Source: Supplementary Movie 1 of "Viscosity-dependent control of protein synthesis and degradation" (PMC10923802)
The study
The authors use Xenopus laevis egg extract, a cell-free cytoplasm that can be diluted or concentrated, to test how cytoplasmic protein concentration affects basic cytoplasmic functions, including making and breaking down proteins.

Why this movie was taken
It is part of the basic characterisation of diluted extracts. Undiluted (1x) cycling extract, made from activated eggs, was mixed with different proportions of its own protein-depleted filtrate (10 kDa cutoff). Ten rows run from 1.0x (top) to 0.1x (bottom). Left: wide-field fluorescence images of SiR-tubulin, a microtubule stain, in wells of a 96-well plate under mineral oil, all shown at equal exposure. Right: SiR-tubulin intensity against time (min) from the centre 1/9 of each well; traces were rescaled, so their heights should not be compared directly between rows. Trace colour differs by dilution. Images were taken every 2 min; the time axis runs from 0 to somewhat over 800 min. No scale bar is shown.

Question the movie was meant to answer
How do the spatial organisation of microtubules and the SiR-tubulin signal over time depend on cytoplasmic concentration?

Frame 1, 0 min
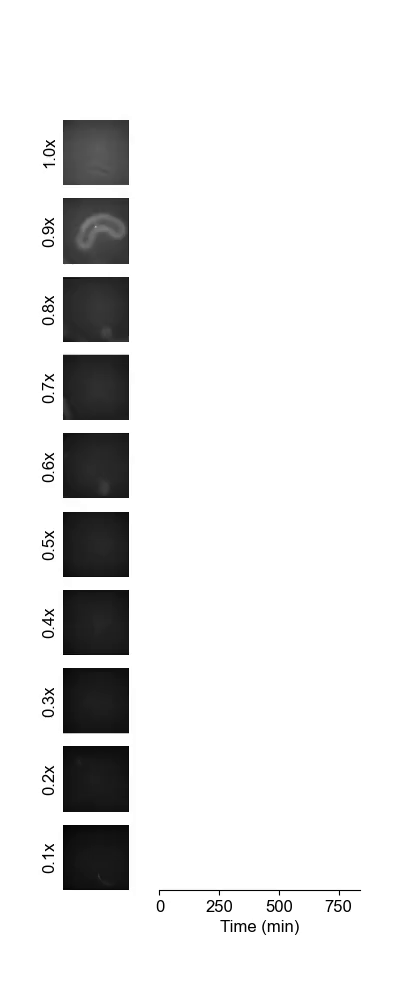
Each well holds cytoplasm from activated frog eggs, with no intact cells but with the tubulin, motors, ribosomes, proteasomes and energy supply needed to run cell cycles. In such extracts, cyclin B synthesis activates Cdk1, which then triggers cyclin destruction through APC/C and the proteasome. Low Cdk1 in interphase favours long, stable microtubules, while high Cdk1 in mitosis makes them short and dynamic. Interphase microtubules and dynein can also sort cytoplasm into cell-like compartments. SiR-tubulin brightens on binding microtubules, so its rise and fall can report both polymer and cycle phase.

The filtrate keeps ions and small metabolites but lacks most proteins, including tubulin dimers (about 100 kDa). The dilution series therefore asks how little protein still supports microtubule organisation and cycling.

At the start, the cytoplasm has no array of asters or compartments, but the more concentrated wells already hold local microtubule structures. The 0.9x well contains a bright, curved, hollow-looking band, and weaker versions appear as a faint loop at 1.0x, small spots at 0.6x and 0.8x, and a streak at the edge of 0.7x. Their presence in five wells makes early microtubule assembly likelier than debris, although a fibre could have seeded the band. A thin bright curve at 0.1x is sharper and may be a fibre. The remaining signal is diffuse and mostly fades with dilution, as expected when tubulin is diluted, though some is probably unbound dye. No oscillation can be judged yet, since the traces are empty.

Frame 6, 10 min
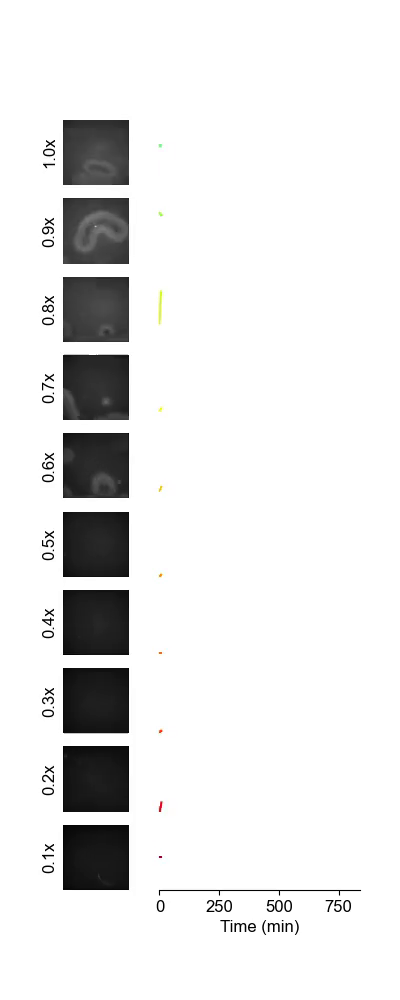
The more concentrated cytoplasm is assembling microtubules outward from local sites. In the 0.6x well, a diffuse spot opens into a ring within about 4 min and keeps widening. The 0.8x spot develops a dark centre, a new focus appears and grows at 0.7x, the loop at 1.0x sharpens and widens, and the 0.9x band also thickens a little.

Bright rims around darker centres suggest polymer concentrated at an advancing front. Probably, microtubules nucleate and grow outward while the interior loses polymer or is cleared by motor-driven transport; the frames cannot separate these.

Bulk polymer is already turning over. The central 0.8x signal rises by more than half to a peak at 6 min and then declines, and the 1.0x signal holds until 8 min and has begun to fall by 10 min, while 0.6x and 0.7x still climb slowly. The rise is consistent with wider polymerisation, although dye equilibration could contribute; the early falls could mark the end of this first interphase in the most concentrated wells.

At 0.5x and below, the cytoplasm shows no such spreading structures yet, only isolated points, perhaps because nucleation is slower with less tubulin and nucleating protein. Ten minutes is too short to judge cycling.

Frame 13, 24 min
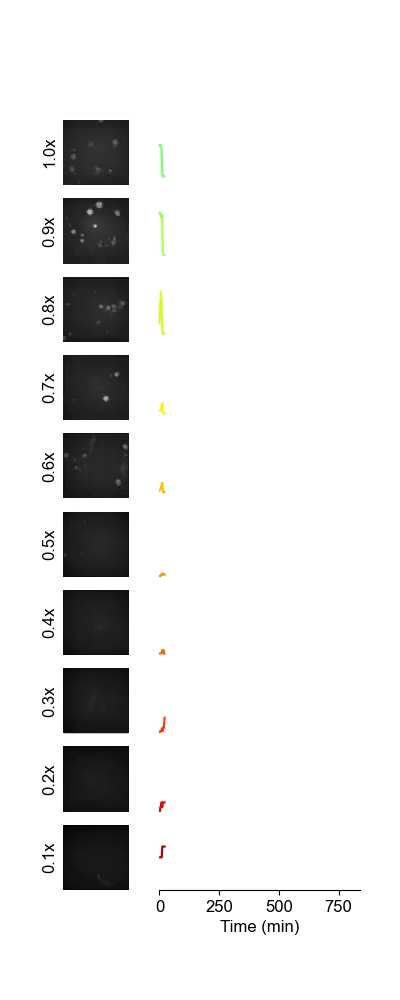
The cytoplasm at 0.6x to 1.0x has taken its microtubules apart and begun building new ones, probably passing through its first mitosis. The 1.0x loop is gone by 12 min; at 0.9x the band persists until 12 min and collapses by 14 min, when the 0.6x to 0.8x structures have also largely vanished. Diffuse signal falls too, most clearly at 0.8x to 1.0x, where it drops to roughly half its peak, so polymer was lost rather than just moved, as expected if active Cdk1 makes microtubules short-lived. Cdk1 itself is not measured.

By about 20 min, small foci appear, and they enlarge by 24 min, probably young asters growing as Cdk1 falls. Most wells now have more sites than before. The 0.7x focus dims without disappearing and regrows at the same place, suggesting that some nucleation sites last through the collapse. The sharp point at 0.9x passes through it unchanged, so it is more likely a fluorescent particle than microtubules.

At 0.5x, only a few faint spots emerge. The 0.3x cytoplasm is out of step: a streak and a few points appear from about 16 min and its signal climbs to about 20 to 24 min, so it is still in net assembly while concentrated wells have collapsed. One collapse and regrowth does not yet establish a period.

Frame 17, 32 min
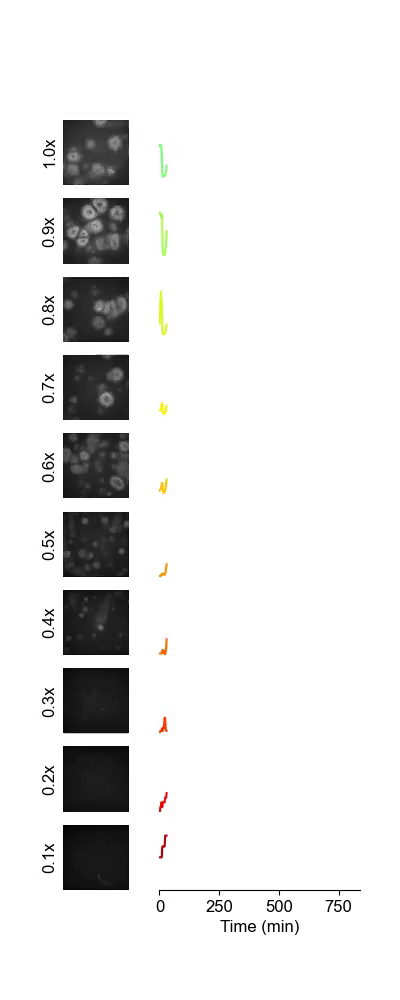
Between 0.4x and 1.0x, the cytoplasm is in a phase of net microtubule assembly, consistent with interphase after Cdk1 falls. Asters at 0.6x to 1.0x expand steadily while bulk signal climbs, so spreading involves new polymer, not just transport. Many hollow out as they widen, most clearly at 0.9x and 0.7x.

At 0.9x and 0.8x, neighbouring asters now press close and flatten against each other, yet dark seams persist between them instead of fusion. In other egg-extract work, antiparallel bundles where asters meet recruit Aurora kinase B and the kinesins MKLP1 and MKLP2 (PMC12516129); something similar may be setting the first compartment borders here. Asters without centrosomes in such extracts can point plus ends inward (same paper), so polarity here is unknown.

More dilute cytoplasm follows later: 0.5x forms many small asters from about 26 min, and 0.4x a few by 26 to 30 min. Half the protein thus still supports nucleation, but growth lags.

The 0.3x cytoplasm passes through its own collapse. Its streak and signal fall at about 26 to 28 min, some 14 min after the concentrated wells, and the streak begins to re-form in the same place by 32 min. This is the pattern expected of a delayed first mitosis. At 0.1x and 0.2x, rising rescaled traces without asters could reflect slow assembly, dye or background drift.

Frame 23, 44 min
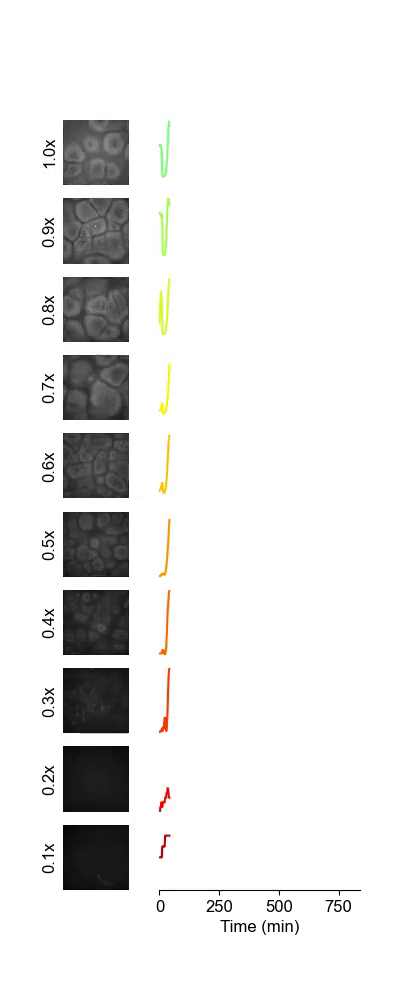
The asters are growing until they run into their neighbours, dividing the cytoplasm into cell-like compartments. At 0.9x, separate rings at 32 min become polygons with narrow dark borders by about 40 min. The 0.8x and 0.7x wells follow, and 0.5x to 0.6x forms smaller territories. Borders persist as signal rises, supporting limited interpenetration, probably with dynein clearing material inward. Where few asters formed, as at 0.7x, each claims a larger territory, so site spacing helps set compartment size.

Bulk signal climbs while rims lose contrast, so polymer is probably filling in behind and between the fronts. At 1.0x, asters stay apart while the cytoplasm between them brightens, perhaps from scattered nucleation or out-of-focus polymer; full strength is not the fastest to partition. Signal at 0.9x levels off and dips slightly, too little to call mitosis.

Even strongly diluted cytoplasm can partition. At 0.3x, asters spread around the re-formed streak from about 34 min as signal rises steeply, and when that well is shown at higher contrast (Supplementary Movie 3) they are touching by about 44 min. The same movie shows a faint streak at 0.2x at about 32 to 34 min that fades by 40 min, possibly a still later first collapse, but no asters there by 44 min. No structures form at 0.1x.

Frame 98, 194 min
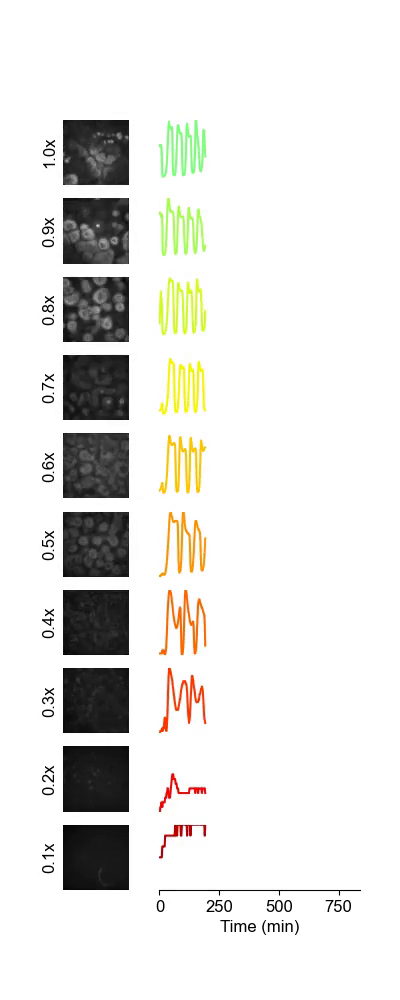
The cytoplasm is now cycling repeatedly: asters grow into compartments, lose their polymer and regrow, as expected if cyclin is made and destroyed each round. At 1.0x there have been about five signal peaks, roughly 35 to 40 min apart, against three broader ones at 0.5x, about 45 to 55 min apart. The oscillator therefore slows only modestly on dilution to half, perhaps because synthesis, degradation and their regulators fall together. At 0.4x an early shallow dip gives way to deep troughs near 96, 148 and 194 min, so cycling there is full. At 0.3x the swings are partial, about 50 to 65 min apart. At 0.2x, asters form at about 50 min and then shrink to bright foci that persist without a clear cycle, seen only at higher contrast (Supplementary Movie 3); 0.1x shows only steps.

Compartments have become smaller and more numerous: mature territories rise from about 10 at 42 min to 25 at 120 min at 1.0x, and from about 13 to over 20 at 0.8x, so organising sites have multiplied. Centrosome duplication or new nucleation could do this.

The first loss of compartments, near 55 to 62 min, sweeps each concentrated well almost at once, but neighbouring regions of the 1.0x and 0.9x wells are now out of phase: at 1.0x, a central patch keeps polymer after its surroundings lose it. Mitotic waves or local period differences would explain this. The early 0.9x dip recurs after most peaks, well short of collapse, confirming it was not mitosis.

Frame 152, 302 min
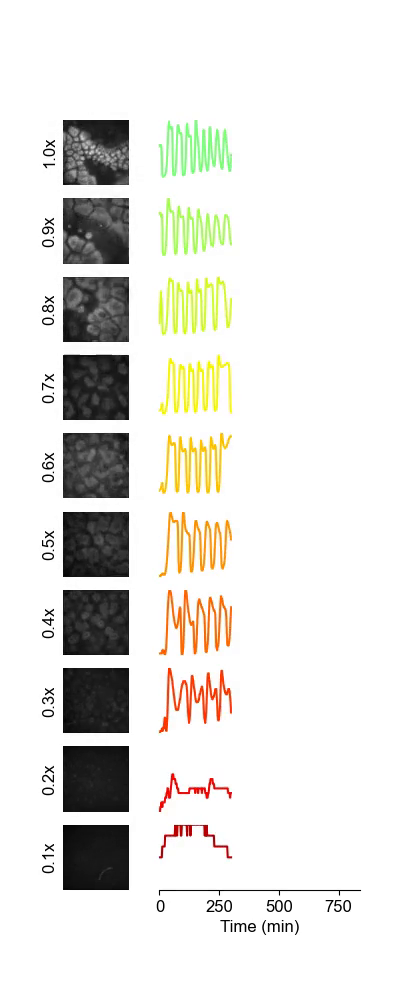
The cytoplasm at 1.0x to 0.8x now cycles as travelling waves rather than in unison. At 0.8x, compartments lose polymer from one edge at about 264 to 268 min, and the loss crosses the well over some 20 to 25 min, at very roughly 90 µm/min. New asters grow behind it while old compartments persist ahead. Mitotic Cdk1 trigger waves would predict this, though they usually run near 60 µm/min (PMC11237086), so a gradient in local timing may contribute. Out-of-phase regions probably average out in the central signal, explaining the shrinking swings at 1.0x and 0.9x.

At 1.0x, about eight peaks have passed, and a band of much smaller compartments re-forms each cycle, supporting continued multiplication of organising sites. Beside that band, however, the cytoplasm along one edge has stayed dark since about 180 min without regrowing asters, so part of the undiluted well has already stopped cycling.

At 0.6x and 0.7x, the latest high-polymer phase is prolonged to nearly an hour, perhaps because cyclin accumulates more slowly. The 0.4x cytoplasm cycles regularly, about 45 min apart, with visible compartments. The 0.3x cytoplasm now falls deeply about every 56 min, with a smaller dip between, and rounded asters form and fade there. Even at 0.2x, small asters brighten at about 206 to 214 min and fade by 292 min when shown at higher contrast (Supplementary Movie 3), the first hint of a slow cycle. The 0.1x signal shows none.

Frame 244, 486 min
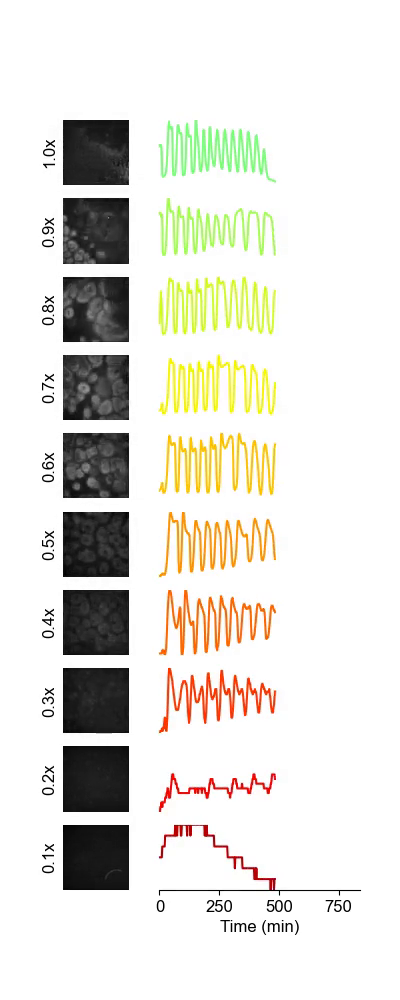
The undiluted cytoplasm is the first to stop cycling throughout its well. After about 13 peaks, latterly 30 to 35 min apart, the 1.0x signal shrinks from about 430 min and flattens below every earlier mitotic trough. The edge zone silent since about 180 min has widened only slowly, but from about 440 min silence also sweeps in from the opposite side at roughly 30 µm/min, leaving a shrinking patch of very small compartments that still brightens briefly around 470 min. Because the silent cytoplasm does not regrow asters, this looks like failure rather than another mitosis. Apoptotic waves in other extracts spread at about 27 µm/min and destroy the microtubule signal (PMC11237086), which fits the final sweep; energy exhaustion or mitotic arrest could also stop it, and no caspase is measured.

More dilute cytoplasm outlasts it. At 0.9x, full swings have returned but with long high-polymer phases. At 0.6x to 0.8x, cycles about 45 to 50 min apart have resumed, so the prolonged phase there was transient. Waves persist: at 0.8x, loss crosses between about 444 and 470 min, with regrowth following.

At 0.3x, oscillation is regular, about 56 min apart, though often double-peaked. At 0.2x, signal peaks recur about every 80 min, near 312, 396 and 476 min, and at higher contrast (Supplementary Movie 3) small asters brighten and fade with them, so this cytoplasm is cycling slowly. The 0.1x signal only drifts down.

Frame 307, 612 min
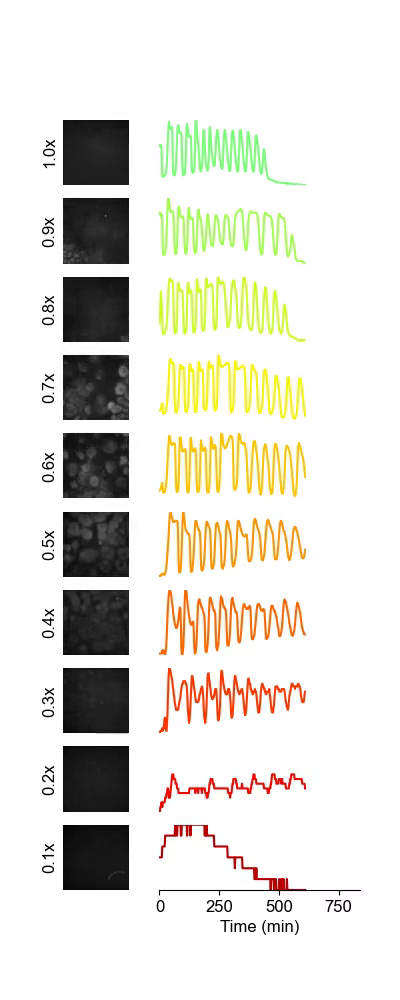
Cycling failure has spread to the 0.8x and 0.9x cytoplasm, while 0.7x and below still cycle. Central signal at 0.8x makes a last reduced peak near 528 min and is down by about 545, apart from a small shoulder near 565; 0.9x follows after a last peak near 554, so failure is not strictly ordered by concentration. At 0.8x, the last patch shrinks away between 574 and 590 min with almost no regrowth.

At 0.9x, a corner of small compartments still regrows from about 580 min and fades by 606 to 612, beside silent cytoplasm. Silence crosses each of these two wells from one side at very roughly 20 µm/min, the same order as the apoptotic waves of other extracts (about 27 µm/min, PMC11237086), though mitotic arrest or uneven energy supply cannot be excluded. Undiluted cytoplasm has been silent for over 100 min, which excludes a normal mitosis. Dilution may delay failure because fewer enzymes share the filtrate's metabolites.

At 0.7x, swings had shifted lower but recover, and waves continue, with asters regrowing on the side that lost polymer first. Cycles at 0.4x to 0.5x have slowed to roughly 50 to 60 min, with smaller swings as peaks fall. At 0.3x, cycles of about 60 min continue with parts of the well out of phase, which flattens the central signal. At 0.2x, small asters are present near 504 and 576 min and gone near 532 and 612 (Supplementary Movie 3), so its slow cycle persists. The 0.1x signal is flat.

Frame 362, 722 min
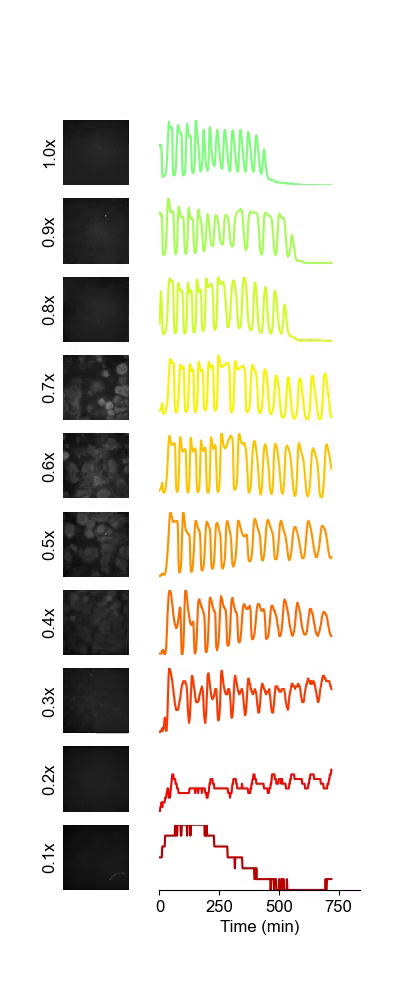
Failure has become complete in the three most concentrated cytoplasms, while more dilute ones keep cycling. The last 0.9x corner of small compartments is gone, and the 0.8x to 1.0x signals stay flat with no new asters. Such long silence makes recovery unlikely, but still does not separate mitotic arrest from apoptosis or energy loss.

At 0.7x, the cytoplasm still supports a travelling wave: asters fill the well by about 694 min, polymer disappears from one side at 700 to 706 min, and small asters regrow there by 716 to 722 min while old compartments fade opposite. Its latest peaks are taller than those before 600 min, so the earlier lowering was not the start of collapse.

The surviving oscillators are slowing, to roughly 50 to 55 min at 0.7x and 55 to 60 min at 0.5x to 0.6x, perhaps as cyclin synthesis or energy supply declines. At 0.3x, swings of about 64 min sit on a rising baseline, and at higher contrast (Supplementary Movie 3) one side of the well holds compartments at 722 min while the other is empty, so waves still cross it and blunt its central signal. At 0.2x, scattered small asters are present at 660 min, nearly gone by 700 min and returning at about 720 min, about 80 min per cycle; they stay isolated rather than forming compartments. The single step at 0.1x has no asters behind it and does not establish cycling.

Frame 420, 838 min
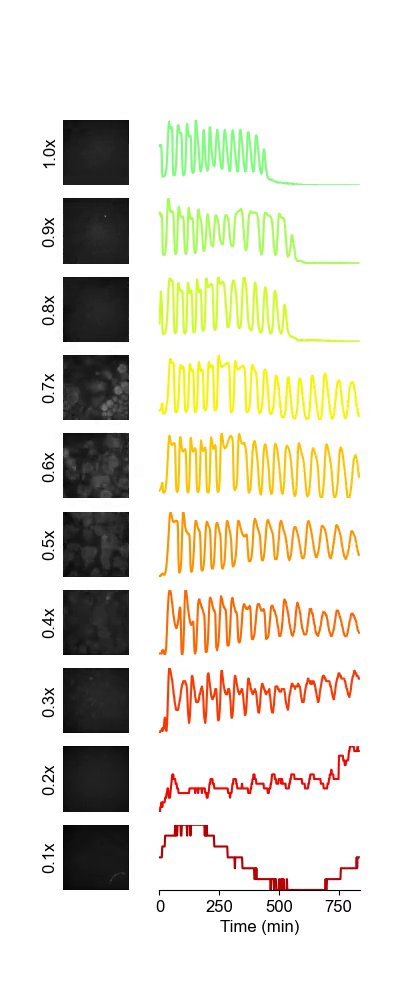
The diluted cytoplasm from 0.2x to 0.7x is still oscillating at the end, having outlasted the three most concentrated extracts, which show no recovery. The survivors keep slowing, to roughly 55 to 60 min per cycle at 0.6x and 0.7x and 60 to 70 at 0.5x. Swings narrow a little at 0.5x to 0.7x, consistent with gradual depletion of energy or synthetic capacity, but not at 0.4x, where the last two are larger than those before.

At 0.7x, compartments broaden until about 810 min, then polymer disappears first from the same side as in the earlier wave. A cluster of small asters regrows there from about 822 to 838 min while older compartments fade opposite. The repeated direction suggests a stable pacemaker or timing gradient; the smaller, denser compartments there may reflect more organising sites. At 0.6x, rings expand into contact by about 822 min, then dim. At 0.5x, irregular territories stay separated by wide dark gaps, so partitioning is incomplete.

At higher contrast (Supplementary Movie 3), the 0.3x well ends with many small asters and compartments, and 0.2x asters are present at 742 min, absent at 776 and back by 820 to 838. A one-frame jump at 0.2x near 750 min lifts its trace without new asters and is probably an artefact; the slow rise at 0.1x also lacks them. Compartments thus needed roughly 0.3x cytoplasm in sustained form, while asters and slow cycling extend to 0.2x.

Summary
Frog egg cytoplasm runs an autonomous cell-cycle clock. When Cdk1 is low, asters grow until they meet and divide the extract into cell-like compartments; when Cdk1 rises, the polymer is lost. Cdk1 is inferred here, not measured. Early microtubule structures in concentrated wells collapsed by 12 to 14 min, with a matching collapse at 0.3x only by about 28 min. New asters appeared from about 20 min and compartments by about 40 min in several wells. Cycling followed every 35 to 40 min at 1.0x, and more slowly in dilute extract. The first losses were nearly simultaneous across concentrated wells; timing desynchronised by 194 min, and loss and regrowth then crossed wells as waves.

The central signal flattened near 470 to 490 min at 1.0x, 545 to 575 at 0.8x and 575 at 0.9x, while 0.2x to 0.7x still oscillated at 838 min. At 1.0x, one edge had been silent since about 180 min, so local failure began long before the central signal collapsed.

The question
The movie answers much of it, helped by Supplementary Movie 3, which shows the same 0.2x and 0.3x wells at higher contrast. Cytoplasm from 0.3x to 1.0x built compartments and cycled; 0.2x made scattered asters that came and went about every 80 min from roughly 200 min; 0.1x showed neither. Period lengthened with dilution: early cycles of about 38 min at 1.0x, 50 at 0.5x and 56 or more at 0.3x. Here dilution also went with longer activity, but 0.9x outlasted 0.8x, and in a series diluted from 2x retentate (Supplementary Movie 2) the last peaks came near 210 to 220 min at 1.2x and 1.4x, 420 at 0.8x and 600 at both 1.0x and 0.6x. Lifespan is therefore only loosely ordered by concentration.

The thresholds are provisional: tubulin is diluted too, equal exposure hides faint asters, rescaling removes amplitude comparisons, out-of-phase regions blur central traces, and only one well per dilution is shown.

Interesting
1. Failure spreads locally. At 0.8x and 0.9x, silence crosses the well at roughly 20 µm/min, and the last sweep at 1.0x runs at roughly 30, near the 27 µm/min of apoptotic waves in other extracts (PMC11237086); the older silent edge at 1.0x spread far more slowly. Apoptosis is a good candidate, but mitotic arrest or uneven energy supply remain. I am confident of the spread, not the cause. Test with caspase and Cdk1 sensors, ATP measurement, caspase inhibitors and added energy mix.

2. Waves keep a preferred direction. At 0.9x, one side leads for many cycles; at 0.7x, small, dense compartments sit on the leading side. In other egg extracts, nuclei act as pacemakers while purified centrosomes alone do not (PMC7755385), so local nuclei could explain this, or fast local cycling may multiply sites. I am moderately sure of the association. Test by adding nuclei, or centrosomes as a control, at one side and imaging a Cdk1 sensor and a nuclear marker.

3. The clock outlasts spatial organisation. At 0.2x, asters form and vanish in each slow cycle but no longer fill the cytoplasm. Tubulin or nucleators may become limiting before the oscillator does. I am fairly sure of the cycle, less so of the cause. Test with a Cdk1 sensor, and by adding back tubulin.

